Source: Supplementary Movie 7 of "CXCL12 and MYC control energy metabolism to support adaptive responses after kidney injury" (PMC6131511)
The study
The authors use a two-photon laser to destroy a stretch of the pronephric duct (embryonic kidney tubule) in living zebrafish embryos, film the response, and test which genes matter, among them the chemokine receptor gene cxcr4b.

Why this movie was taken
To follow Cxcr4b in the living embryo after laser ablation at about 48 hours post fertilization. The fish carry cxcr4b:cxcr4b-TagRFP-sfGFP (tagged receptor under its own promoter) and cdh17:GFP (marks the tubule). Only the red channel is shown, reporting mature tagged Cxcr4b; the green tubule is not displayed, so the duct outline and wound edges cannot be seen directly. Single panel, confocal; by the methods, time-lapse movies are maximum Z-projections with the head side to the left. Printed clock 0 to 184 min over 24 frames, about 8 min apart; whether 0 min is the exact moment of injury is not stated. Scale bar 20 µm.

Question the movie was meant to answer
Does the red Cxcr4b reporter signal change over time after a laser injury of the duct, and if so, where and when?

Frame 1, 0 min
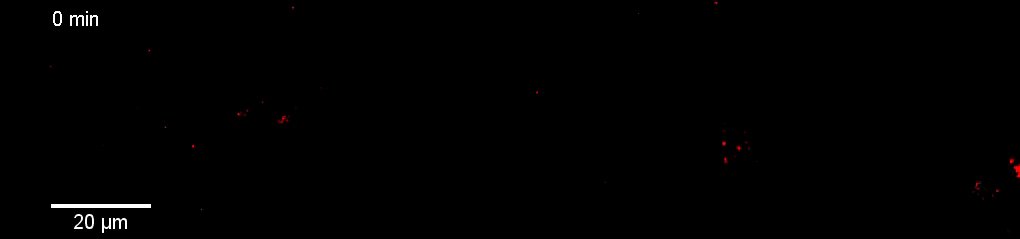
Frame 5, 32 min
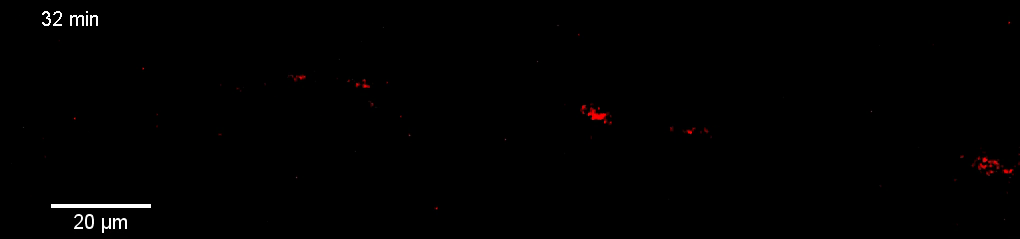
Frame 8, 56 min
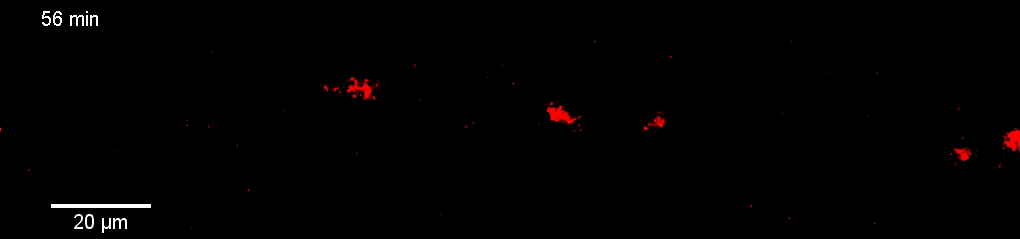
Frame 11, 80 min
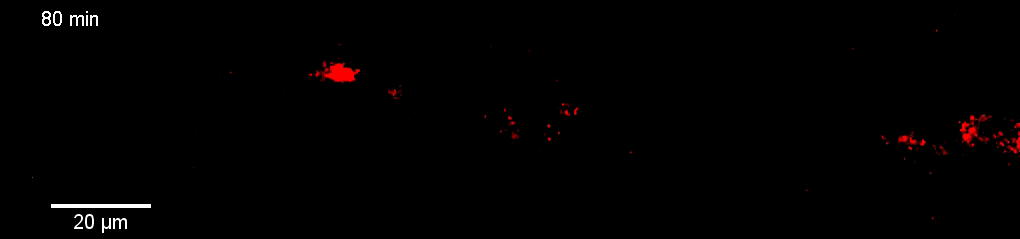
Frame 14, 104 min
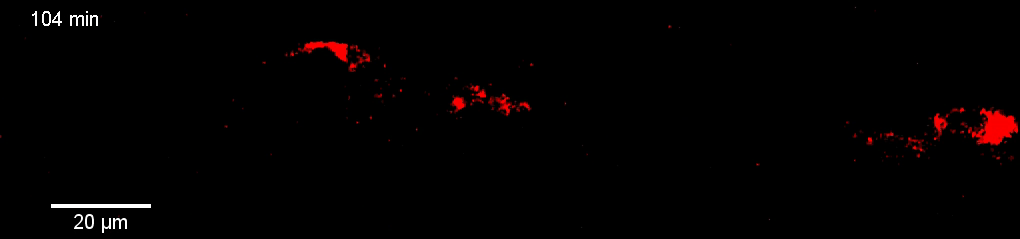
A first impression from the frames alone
Mature Cxcr4b rises strongly after injury, both at the wound and far behind it, and is still rising after the gap closes. Seen: a few faint puncta at 0 min become large dense masses by 160-184 min at the join and in a chain of clusters far tailward. Isolated background specks do not increase, which argues against a simple gain change. The front and rear clusters, about 100 µm apart, both strengthen between about 96 and 120 min, and growth continues after tissue fills the gap at 160 min. Established: TagRFP matures slowly (about 100 min, as given in the notes). Inference: near-simultaneous rises far apart fit a common start at injury followed by a maturation delay better than a signal spreading slowly from the wound. Continued rise after closure may be delayed maturation rather than ongoing induction. Cells entering the field, depth changes and saturation also contribute.

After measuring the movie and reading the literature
Receptor marker rises at wound and farther back
In one fish embryo whose kidney tube was cut by laser, the red marker for a cell-guidance receptor builds up at both cut ends and in a second patch far behind the wound, as the authors already report, but the far patch's sudden step is a bright clump sliding into the picture, so the movie does not show that both places follow one clock started by the injury.

First, what could not be tested: this is one embryo in one recording, without an unablated time course of the reporter, the green timer half, or raw stacks. Cause is therefore open.

After a laser cut through the embryonic kidney duct, red tagged Cxcr4b builds up at both cut ends (2 of 2). Total red area grows from 228 to 12,709 pixels over 184 min and still rises after the gap closes at about 152 min. Off-duct specks increase only slightly, and green over the mid-duct and gland stays nearly stable, so a gain change is not the explanation. Laser autofluorescence is unlikely too: with another red reporter the authors saw background only in injured cells.

A rear patch lies in the duct beside and behind the corpuscle of Stannius, a small gland bulging from the duct. The gland shows almost no red here, although the uninjured still shows it positive. The display floor is high, and lack of red is not lack of receptor.

The first reader argued that front and rear strengthen together at 96 to 120 min, pointing to a shared start and a maturation delay. The pixels do not show this. The big rear step is a clump entering at the right edge already bright. Of three rear clumps tracked, one stayed flat, one grew modestly and one fell. Counting only duct that was in the field throughout, rear red is flat from 104 to 128 min (528 to 458 pixels) and rises afterwards, to 1,331 at 176 min, while the tail-side front was already rising by 112 min. The rear thus brightens, but later. Part may be focus: green there rises too, and the last frame jumps everywhere. An early spike at the tail front, at 8 min, coincides with sharper green and looks like focus. TagRFP does mature in about 100 min, so a delay must exist; this movie cannot measure it.

Stretch is the authors' explanation of the distal rise, given to a reviewer. The duct from cut end to gland lengthens from 52 to 107 µm, and maximal stretch was placed about 100 µm from the wound edge in PMC4092191. Against it, the lengthening is nearly complete by 104 min, before the in-field rise, and two clumps switched on out of view. I put it at 30%.

Both accumulations are in the source paper, in Fig. 5a and the movie description. New here are only the time course and entry correction. As a side finding, the figure's 96 min panel matches the movie's 112 min frame, and the scale bars differ about 1.6-fold.

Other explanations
(1) Common start at injury plus TagRFP maturation delay (first reader). For: 100 min maturation is the value used for this same transgene; growth continues after closure; a rear in-field rise after 128 min is compatible with a delay. Against: the simultaneous step is field entry; entry-corrected rear is flat at 104-128 min while the tail front rises 619 to 1,494 px. As the account of timing: 20%.
(2) Field entry alone for the rear. For: B and C enter bright. Against: the entry-corrected rise, 528 to 1,331 px by 176 min. Alone 15%; as a large contributor 90%.
(3) Focus or sampling with a high display floor. For: the 8 min spike matches sharper green; rear green rises with the late red; the CS bulge, positive in the uninjured still, has at most 0.4% red pixels in any of 24 frames, so absence of red is not absence of receptor. Against: area rises many-fold in all three regions while mid-duct and CS green change little. Alone 10-15%.
(4) Slower receptor turnover instead of more transcription: TagRFP reports long-lived receptor, and lifetime responds to ligand. In situ favours transcript at the front; undecided at the rear. Contribution 30%.
(5) Constitutive CS signal. Against: red lies in the duct beside the bulge. 10%.

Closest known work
Nearest: PMC6131511 (opened), the source: same recording, same near and distal accumulation; left as new is only the time course and the entry correction. PMC4092191 (opened): ablated pronephros, maximal stretch about 100 µm from the edge and two bands of proliferation; no Cxcr4b in the passages read. PMC4725204 (opened): same timer transgene, TagRFP maturation 100 min; lateral line, no injury. PMC6250424 (opened): the CS is extruded from the distal tubule, separate in about 70% at 50 hpf; no cxcr4b passage returned. PMC9455417 and PMC9322613 (opened): same injury model; the passages found give no Cxcr4b reporter time course. PMC3399848 (abstract only): migration-induced stretch drives proliferation in the developing pronephros.

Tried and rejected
Global gain change as the cause (specks up only slightly, mid-duct and CS green stable). Red belonging to the CS bulge. Regional onset times at 25% and 50% of final: dominated by saturation, entry and flicker, not used. Shared frame-to-frame fluctuation: correlations 0.27-0.53 over all frames, -0.46 to 0.05 after frame 4, so no steady common-mode artefact but an early one is possible. Movie 4 as an unablated control: different reporter, its red falls over time. Clump A tracking after 160 min drifts onto B, not used. CS tracked by template, scores 0.84-0.99.

